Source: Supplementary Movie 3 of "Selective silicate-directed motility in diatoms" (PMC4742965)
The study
The authors ask whether the motility of single-celled benthic diatoms depends on dissolved silicic acid (dSi), which they need to build their cell walls. They use Seminavis robusta, a pennate diatom that glides on surfaces, and point sources made of aluminium oxide particles.

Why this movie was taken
It is the dSi treatment; a separate movie shows a control bead without dSi. Cells of strain F2-31B were grown to stationary phase, starved of silicon for 3 days in low-dSi medium in well plates, then given beads loaded with dSi (about 1.4 nmol per bead in the standard assay), from which dSi diffuses out. Single panel, greyscale light microscopy, no fluorescent marker described; cells appear bright on a dark background, probably through image processing (not stated). The bead is the large object near the centre; the small elongated objects are the diatoms. Clock in min:s, 00:00 to 09:58; the methods give 1 frame per s for tracking movies. Playback is 50 times accelerated. Scale bar 50 µm.

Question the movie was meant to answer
How do dSi-starved cells move and distribute over about 10 min when a dSi-loaded bead is present?

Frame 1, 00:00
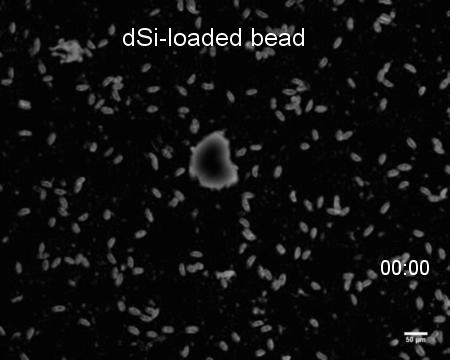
The system is a lawn of *Seminavis robusta*, single-celled raphid diatoms living on a surface and starved for three days of the silicic acid they need to build new silica walls. In diatoms generally, silicon transporters take up dSi, which is polymerised inside a silica deposition vesicle into the valves and girdle bands needed for division, so starved cells usually stall in the cell cycle. Raphid diatoms glide without flagella: they secrete adhesive mucilage through the raphe, a slit in the valve, and actin-myosin motors probably pull on it to drive the cell along its long axis, forwards or in reverse.

The bead leaks dSi and should set up a gradient, highest at its surface. The experiment asks whether hungry cells sense this and bias their gliding, by direction, speed or reversals, so that they gather at the source.

At 00:00 the cells, each roughly 25 µm long, are scattered over the surface with mixed orientations and no common heading toward the bead. Only a few lie close to it, with no ring around it, and the small clumps lie elsewhere, so no accumulation is evident yet. One still frame cannot show which cells are gliding, and the dSi itself is invisible.

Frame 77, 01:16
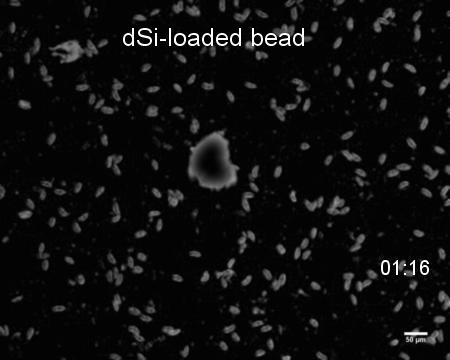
The lawn is mostly parked, with a minority of gliding cells, and the ground near the bead thins slightly rather than filling. At any moment only about one diatom in six glides; the others hold position and orientation. Movers travel tens of micrometres, often along their long axis, in varied directions. One cell below and to the left of the bead glides toward it, meets a stationary neighbour, then backs away at roughly 3 µm/s. This fits a reversal of raphe-driven gliding, perhaps caused by contact rather than dSi.

Near the source, cells turn over rather than collect: two close to its right side are no longer there, and one beside its left edge sits still for about 50 s, then apparently moves off to join a nearby pair. Cells within 150 µm of the bead's centre drop from about 17 to 13. Small molecules diffuse a few hundred micrometres within about a minute, so dSi has probably already reached these cells. If they are sensing it, any response is still too weak to show in their distribution.

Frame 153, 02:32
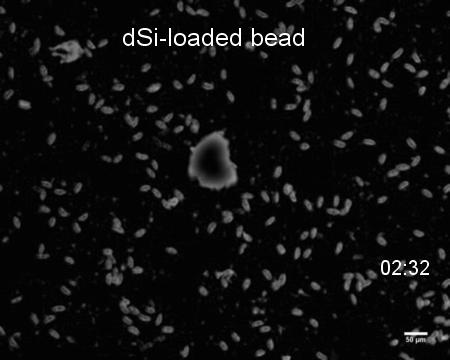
The starved diatoms around the silica source are starting to move, and the first loose accumulation follows. About 100 to 200 µm from the bead's centre, the share of cells gliding roughly doubles to about a third, while beyond 300 µm it stays near one in six. Cells within 150 µm first dip to about 10 near 01:40, then rise to about 18, with several newcomers above and to the left of the bead and others below and to its right. Its surface stays bare, with only one or two cells within 100 µm, and the two cells beside its right edge have left.

Motility that picks up near the bead first suggests a dSi effect on gliding itself. In other work, non-induced starved *S. robusta* near dSi beads speed up over time (PMC6331598), so slowing down at the source is the less likely route. The gain is still within what random traffic could give, so it needs to persist.

Gliding cells also cluster briefly away from the source. To the bead's right, about three cells meet beside a parked neighbour around 02:07 and entangle, then shift off it and are only partly apart by 02:32. Contact, perhaps through sticky mucilage, probably holds them, so a momentary clump is poor evidence of attraction to dSi.

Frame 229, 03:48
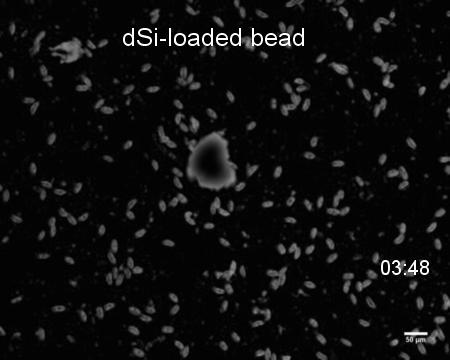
The starved cells continue to gather around the silica source, so the enrichment has now persisted through a second interval. Cells within about 100 µm of the bead's centre rise from one or two to about 9, along its upper left, left and lower sides, and those within 150 µm from about 18 to 26. More than half of the cells in this zone now glide, against about one in five far away, and some that were parked from the start have set off. One cell reaches the lower right edge by about 03:10, and a cell is still there at 03:48.

The approach is uneven. One cell to the upper right glides inward about 110 µm between 02:45 and 03:23, roughly 3 µm/s, then skirts the top of the bead and carries on without stopping. Several cells bunch near the upper left edge at 03:23, then partly separate, yet most remain nearby. This fits a biased search by more active cells, probably with longer inward runs, more than a straight course to a fixed stop.

Some neighbours, including one just right of the bead, have not moved so far. Clusters also form away from it, and contact with the bead or neighbours could retain cells; the dSi-free control must separate these effects.

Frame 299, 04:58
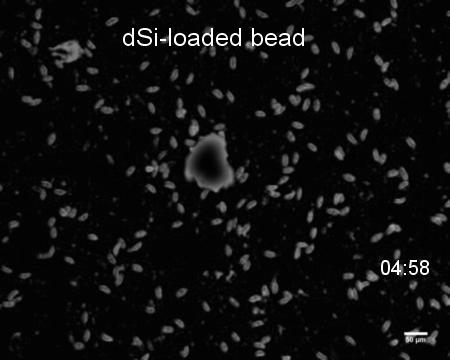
The crowd close to the silica source settles into steady exchange while the ground around it keeps filling. About 26 cells lie within 150 µm of the bead's centre at both ends of the interval, and the inner 100 µm holds about 10. Cells still visit without settling: around 04:23 about half a dozen line up just below the bead, then most disperse by 04:58. Its lower right edge keeps receiving cells, ending with a pair beside it, while four or five bunch about 120 µm to the left of its centre.

Enrichment is building further out, where cells 150–200 µm from the centre rise from about 11 to 18, many of them on the right. If they are sensing dSi, the response is probably livelier gliding with a weak bias in runs or reversals rather than arrest at the source.

The neighbour parked just right of the bead since the start sets off soon after 04:23. More of the distant cells now glide as well, about three in ten, so the move from rest to gliding is spreading across the lawn, although many there remain parked.

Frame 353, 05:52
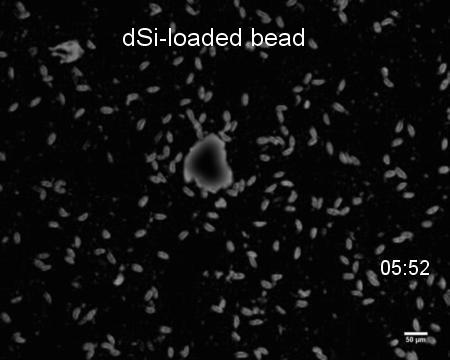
The starved diatoms are gathering close to the silica source again. Cells within about 100 µm of the bead's centre rise from roughly 10 to 13 and those within 150 µm from about 27 to just over 30, and the extra cells now sit closer to its surface.

The gain is still a balance of arrivals and departures. Cells bunch beside the upper left edge from about 05:07 and regroup repeatedly. By 05:52, short strings of cells lie above the bead, several with long axes pointing roughly toward it, as expected if they glide along the raphe on inward or outward runs. A cluster presses against the lower left edge around 05:34, then thins. The lower right edge empties by 05:25, yet holds three or four cells at 05:52.

This strengthens the case for a dSi-biased search, probably through longer inward runs. Adhesion to neighbours or the bead could also help retain arrivals.

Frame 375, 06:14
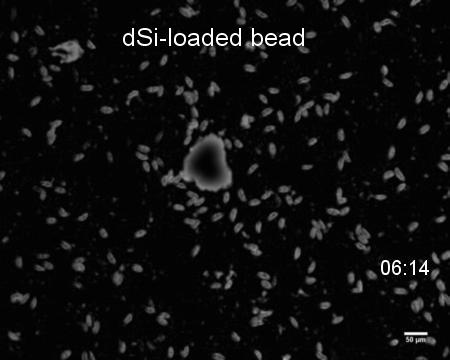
The silica source now holds a loose, circulating crowd: cells change places around it without the crowd clearly growing or dispersing. About 13 to 15 diatoms lie within 100 µm of the bead's centre at both ends of these 22 s, and just over 30 within 150 µm.

The lower right edge empties as its cells leave, one gliding away after about 06:07. Cells touch the underside around 06:03 to 06:07, then draw back, and by 06:14 a broad band of separate cells lies below the bead. Others bunch against the lower left edge, while the strings above merge and re-form as one line running outward from the upper left.

Contact with the bead therefore does not usually stop gliding. Cells that leave probably reverse or turn back while still nearby, which would hold the crowd close if dSi biases those decisions. A three-cell knot that forms to the upper right, and others farther off, show that chance encounters still make clumps too.

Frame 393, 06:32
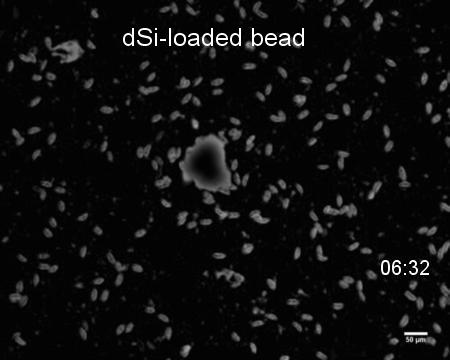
The crowd around the silica source keeps renewing itself without clearly growing. Roughly 14 cells still lie within 100 µm of the bead's centre and just over 30 within 150 µm, but they occupy different sides. The strings at the upper left break up, and the cluster against the lower left edge scatters by about 06:23, with a small pair nearby again by 06:32. Meanwhile several cells come to line the bare lower right edge, and others gather at the upper right shoulder and underside.

One cell just right of the bead shows how turnover can preserve a crowd: it glides outward until about 06:20, reverses, then returns past its starting point to lie near the lower right edge, at roughly 5 µm/s. This supports my suggestion that departing cells turn back while still close. Falling dSi probably promotes such reversals, but one track cannot separate that from spontaneous reversal, and clumps also form far from the bead.

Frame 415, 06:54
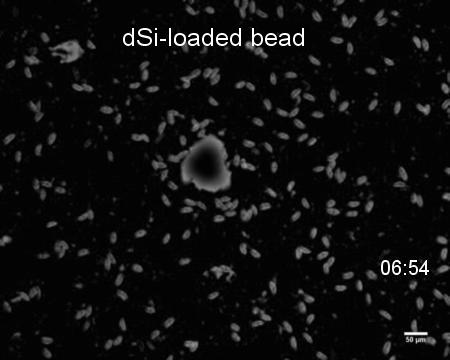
The crowd at the silica source is still in dynamic balance: diatoms reshuffle around the bead, but their number holds. About 14 to 16 cells lie within 100 µm of its centre and just over 30 within 150 µm, much as at 06:32.

The lower right edge empties again. One of its cells appears to glide up beside the bead to join two others in a short string at the right edge. Below the bead, about half a dozen cells pack together around 06:47, then loosen into a band without scattering far. Cells touching the upper left side mostly separate while a small group forms at the top.

This still fits brief contacts plus frequent turning back, probably favoured by dSi. Yet a chain of cells about 240 µm to the upper right also assembles by 06:47 and loosens by 06:54, so cell contact alone can make such short-lived clumps. The sustained excess near the bead is the stronger evidence of attraction.

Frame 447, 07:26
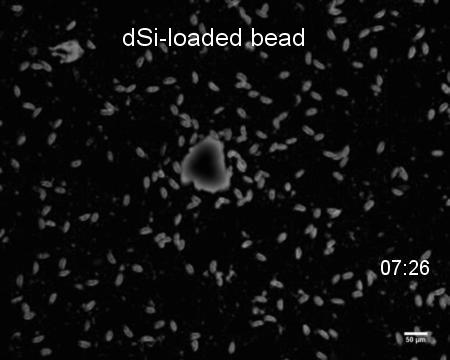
The crowd at the silica source keeps its size but shifts around the bead, from the underside toward the right. By eye, 16 to 18 diatoms still lie within 100 µm of the bead's centre and just over 30 within 150 µm. The broad band below the bead breaks up. By 07:26 only a few cells and small groups remain close to the underside, with sparse ground beyond them.

On the right, about four cells spread outward in a loose row at 07:15 appear to close up toward the bead by 07:21, and two or three sit in a knot just off the lower right edge at 07:26. Others form a short curved string along the right edge. Several neighbours shortening their distance together fits inward runs biased by dSi, though identities are uncertain and contact could also draw them into a knot.

The cells gathered at the top persist until about 07:15, then separate, so retention there is brief. A stable total with changing sides suggests that cells are held near the source without fixed attachment.

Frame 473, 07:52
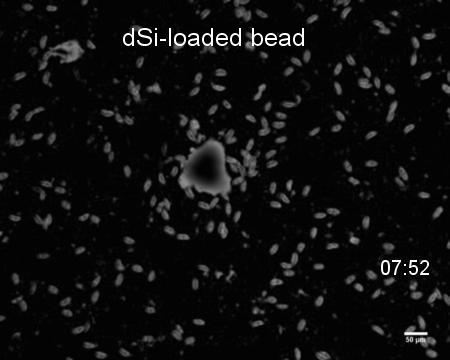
The starved diatoms now pack more tightly against the silica source, most of all along its right side, so the crowd is probably growing again. About 19 cells lie within 100 µm of the bead's centre, up from 16, and roughly 37 within 150 µm, a modest gain that needs to persist.

The short string and nearby knot on the right break up into cells along that edge by 07:35. More cells join from just outside, and a dense group of perhaps six to eight still presses together there at 07:52, though its members shift position. This fits inward runs toward the highest dSi, with cell contact probably helping to hold the group.

As the crowd packs in, the bead itself slips roughly 10 µm downward, mostly after about 07:45, and starts to turn, while the stationary clump far to its upper left stays put. Cells pushing or pulling on it through mucilage probably move it, though a passive slip is possible.

Below the bead, an arc of cells lines the underside around 07:35 to 07:39, then opens outward. The knot farther to the right meanwhile disperses, so clumps away from the source still dissolve without leaving a lasting excess.

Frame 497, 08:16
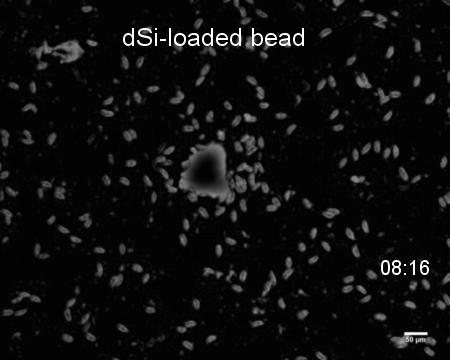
The gain around the silica source has held, with the crowd now drawn in on both flanks. About 17 to 20 diatoms lie within 100 µm of the bead's centre and just under 40 within 150 µm, much as at 07:52, though overlapping cells make the counts uncertain.

The dense group on the right loosens around 08:04 without dispersing. Just above it, cells form a short string by 08:08 that closes into a knot by 08:12, while others still pack the lower right edge at 08:16. Ground just beyond this group is now nearly empty, as expected if neighbours moved inward and few left, although identities are uncertain.

On the left, cells gather along the edge from about 08:04 and remain nearby, while the upper left cluster breaks up early. The bead slips a further 5 to 10 µm downward and has turned by roughly 10 to 15° since the crowd packed against it, probably as cells push and pull at its edges.

Retention on several sides favours attraction to dSi over one sticky clump, but adhesion may still help hold the knots. Distant cells also form a loose arc, so local grouping alone is not evidence of attraction.

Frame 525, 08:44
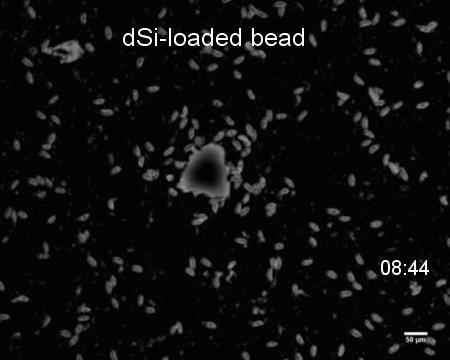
The enlarged crowd at the silica source holds while its members regroup around it. About 20 diatoms lie within 100 µm of the bead's centre and about 40 within 150 µm, so the recent gain has now lasted a further interval.

On the right, cells link end to end in a curved string by 08:21, which breaks up by 08:35. Some gather at the upper right shoulder, and about four press against the right edge at 08:44. The left edge thins while a short file extends from the upper left. The ground to the right stays sparse and that below the bead has opened, as expected if the crowd draws on nearby cells, although outward movement could also clear it.

A side-by-side pair below the bead holds from about 08:25. *S. robusta* mates between opposite mating types (PMC3603935), and small starved cells not primed by a partner's pheromone choose dSi over the mating attractant (PMC6331598), so in this single strain pairing more likely reflects contact or adhesion than mating. Distant cells also rearrange into chains, so the lasting excess remains the better evidence for dSi attraction.

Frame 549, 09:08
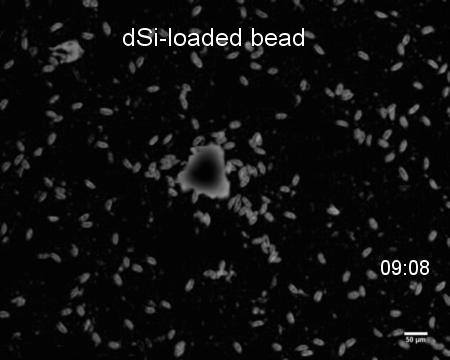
The starved diatoms hold their enlarged crowd around the silica source, but its weight shifts to the left and lower right. About 20 cells still lie within 100 µm of the bead's centre and about 40 within 150 µm, so the excess persists without further clear growth. The upper left file and much of the upper right shoulder thin out, while tight groups form along the left edge.

Below and to the right, several cells appear to glide inward by 08:52, link into a file by 08:56, then stay as a knot roughly 220 µm from the bead's centre. Others bunch between that knot and the bead. This fits inward runs that contact or mucilage can interrupt before cells arrive.

Farther right, single cells disagree. One, about 330 µm away, glides about 60 µm past the bead rather than toward it, while another starts about 280 µm away and glides steadily about 65 µm inward, at roughly 3 µm/s. Any dSi bias at this range is therefore too weak to read from single tracks. The side-by-side pair below the bead still holds, while distant chains keep breaking and re-forming.

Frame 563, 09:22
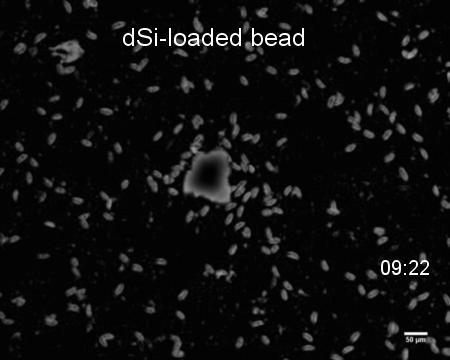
The starved diatoms keep their crowd at the silica source while its tight groups loosen. By eye, about 20 cells still lie within 100 µm of the bead's centre and about 40 within 150 µm, so breaking up a clump does not mean leaving the source. The groups on the left open into a loose line along the bead's left and upper left edges. The knot to the lower right tightens by about 09:13, draws out into a file by 09:17, then spreads, with several cells left scattered between it and the bead.

The side-by-side pair below the bead separates from about 09:13 and lies as two distinct cells by 09:22, which supports passing contact or adhesion over mating.

Between 09:20 and 09:22 the bead moves again, shifting roughly 10 µm and seeming to turn slightly, while the stationary clump below it stays put. Cells pressing or pulling on it probably moved it, since raphid diatoms can drag attached particles, but a passive slip is also possible.

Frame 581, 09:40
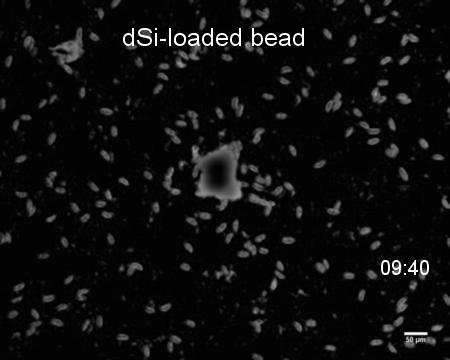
The starved diatoms are now probably moving their silica source as they crowd against it. The bead shifts roughly 25 µm further to the right and rotates slightly, while parked cells and the stationary clump below hold position. It goes in steps, with one shift by 09:25, little movement until about 09:31, another by 09:34, and a slight return by 09:40. This stop-and-go pattern supports cells pushing or pulling over a single passive slip. Several press against the upper left side during the movement, but others touch elsewhere, so which ones supply the force is unclear.

The crowd persists with perhaps slight loosening: by eye, 15 to 20 diatoms lie within 100 µm of the bead's centre and 35 to 40 within 150 µm, though cells overlapping its edge are hard to count. The upper left group disperses partly, leaving some cells at the bead and others in a loose outer arc. At the lower right, cells knot around 09:34, then draw into a short file, so retention there still involves constant regrouping.

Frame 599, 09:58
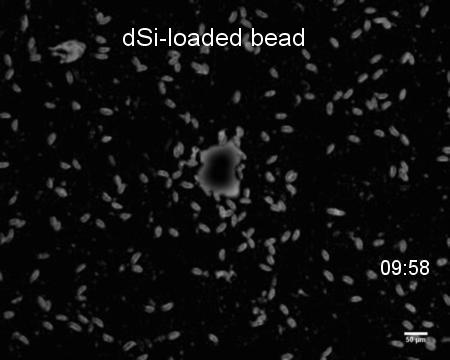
The starved diatoms end the movie as a loose, still-moving crowd around their silica source. About 15 cells lie within 100 µm of the bead's centre and about 33 within 150 µm, against about 5 and 17 at the start.

The crowd again changes sides. The lower right group presses closer by 09:46, then thins to a small knot. Cells above the bead line up nose-inward by 09:49 and end against its upper edge, while others gather beneath it. Farther below and to the right, a knot draws out into a file and separates.

The bead stays nearly still until about 09:55, then shifts roughly 10 µm upward and seems to turn. This new direction suits changing pushes or pulls from different cells better than steady drift.

The lasting excess fits dSi-biased gliding, which would keep cells near silica for wall building, though uptake is not visible. In the study's separate movie with a dSi-free bead, diatoms touch the bead and briefly clump beside it, but no comparable crowd builds over the same time, so contact alone is unlikely to explain the gathering.

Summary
*Seminavis robusta* glides along its raphe, probably by actin-myosin pulling on secreted mucilage, and can reverse. Silicon-starved cells need dSi for new walls. At 00:00 they lie scattered, with about 17 within 150 µm of the bead's centre, about the field-wide density, and about 5 within 100 µm. Most are parked, and the zone around the bead first thins, to about 10 cells near 01:40. From then on more cells near the bead start gliding, before those far away do. Enrichment begins by 02:32 and strengthens by 03:48. Around 04:58 it grows mainly 150–200 µm out, then closes in, with just over 30 cells within 150 µm from 06:14. It peaks near 40 around 08:00–09:22, with about 20 in the inner zone, and ends near 33.

The crowd is never fixed. Cells arrive, touch the bead, back away and regroup on other sides, while clumps farther off form and dissolve. This suggests that many cells turn back while still near the source, so the excess builds through biased two-way gliding. The dSi, its sensing and its uptake are not visible.

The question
The starved diatoms glide back and forth, typically at 2 to 4 µm/s, and come to form a loose, exchanging crowd around the dSi bead. Cells within 150 µm go from about 17 (00:00) to 13 (01:16), 27 (04:58), 32 (06:54), 39 (08:44) and 33 (09:58). Gliding cells 120–200 µm away drift inward on average by about 0.5 µm/s between 01:16 and 06:40, and this bias fades once the crowd is full. Most cells elsewhere stay dispersed.

In the separate dSi-free movie, whose field is sparser, the same zone holds only about 6 to 12 cells, near its field average, and no lasting crowd forms. That supports dSi as the cause, within one movie of each kind. How individual cells decide is only partly answered, because identities are often lost; it needs longer tracks of heading and reversals. In other work, non-induced starved *S. robusta* around dSi beads also speed up (PMC6331598).

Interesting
1. *Parked cells set off, sooner near the source.* By 03:48 about half of the initially parked cells within 250 µm have left their places, against a quarter beyond 350 µm; the dSi-free movie shows no such dependence on distance. By the end nearly all have moved, and distant cells of the control become more active too, so part of the waking is not due to dSi. A few, such as one far to the left of the bead and one far above it, never move and could be dead, resting or stuck. I am moderately sure, as few cells lie near the bead. Test with more beads, several dSi doses and viability stains.

2. *The cells probably move the bead.* It creeps about 15 µm left by 07:20, slips about 15 µm down and turns between 07:40 and 08:15, then steps about 25 µm right after 09:20, while fixed clumps stay put. The control bead also creeps, by roughly 18 µm, with few cells around it, so flow or slipping could contribute. Test with bead tracking, immobile cells and actin inhibitors.

3. *Gliding cells form brief knots and end-to-end files,* near the bead and far from it (chains at 08:44). Contact or mucilage may delay them and help retention. The grouping is clear, its function a guess. Test by varying cell density, labelling mucilage and comparing knot lifetimes with and without dSi.

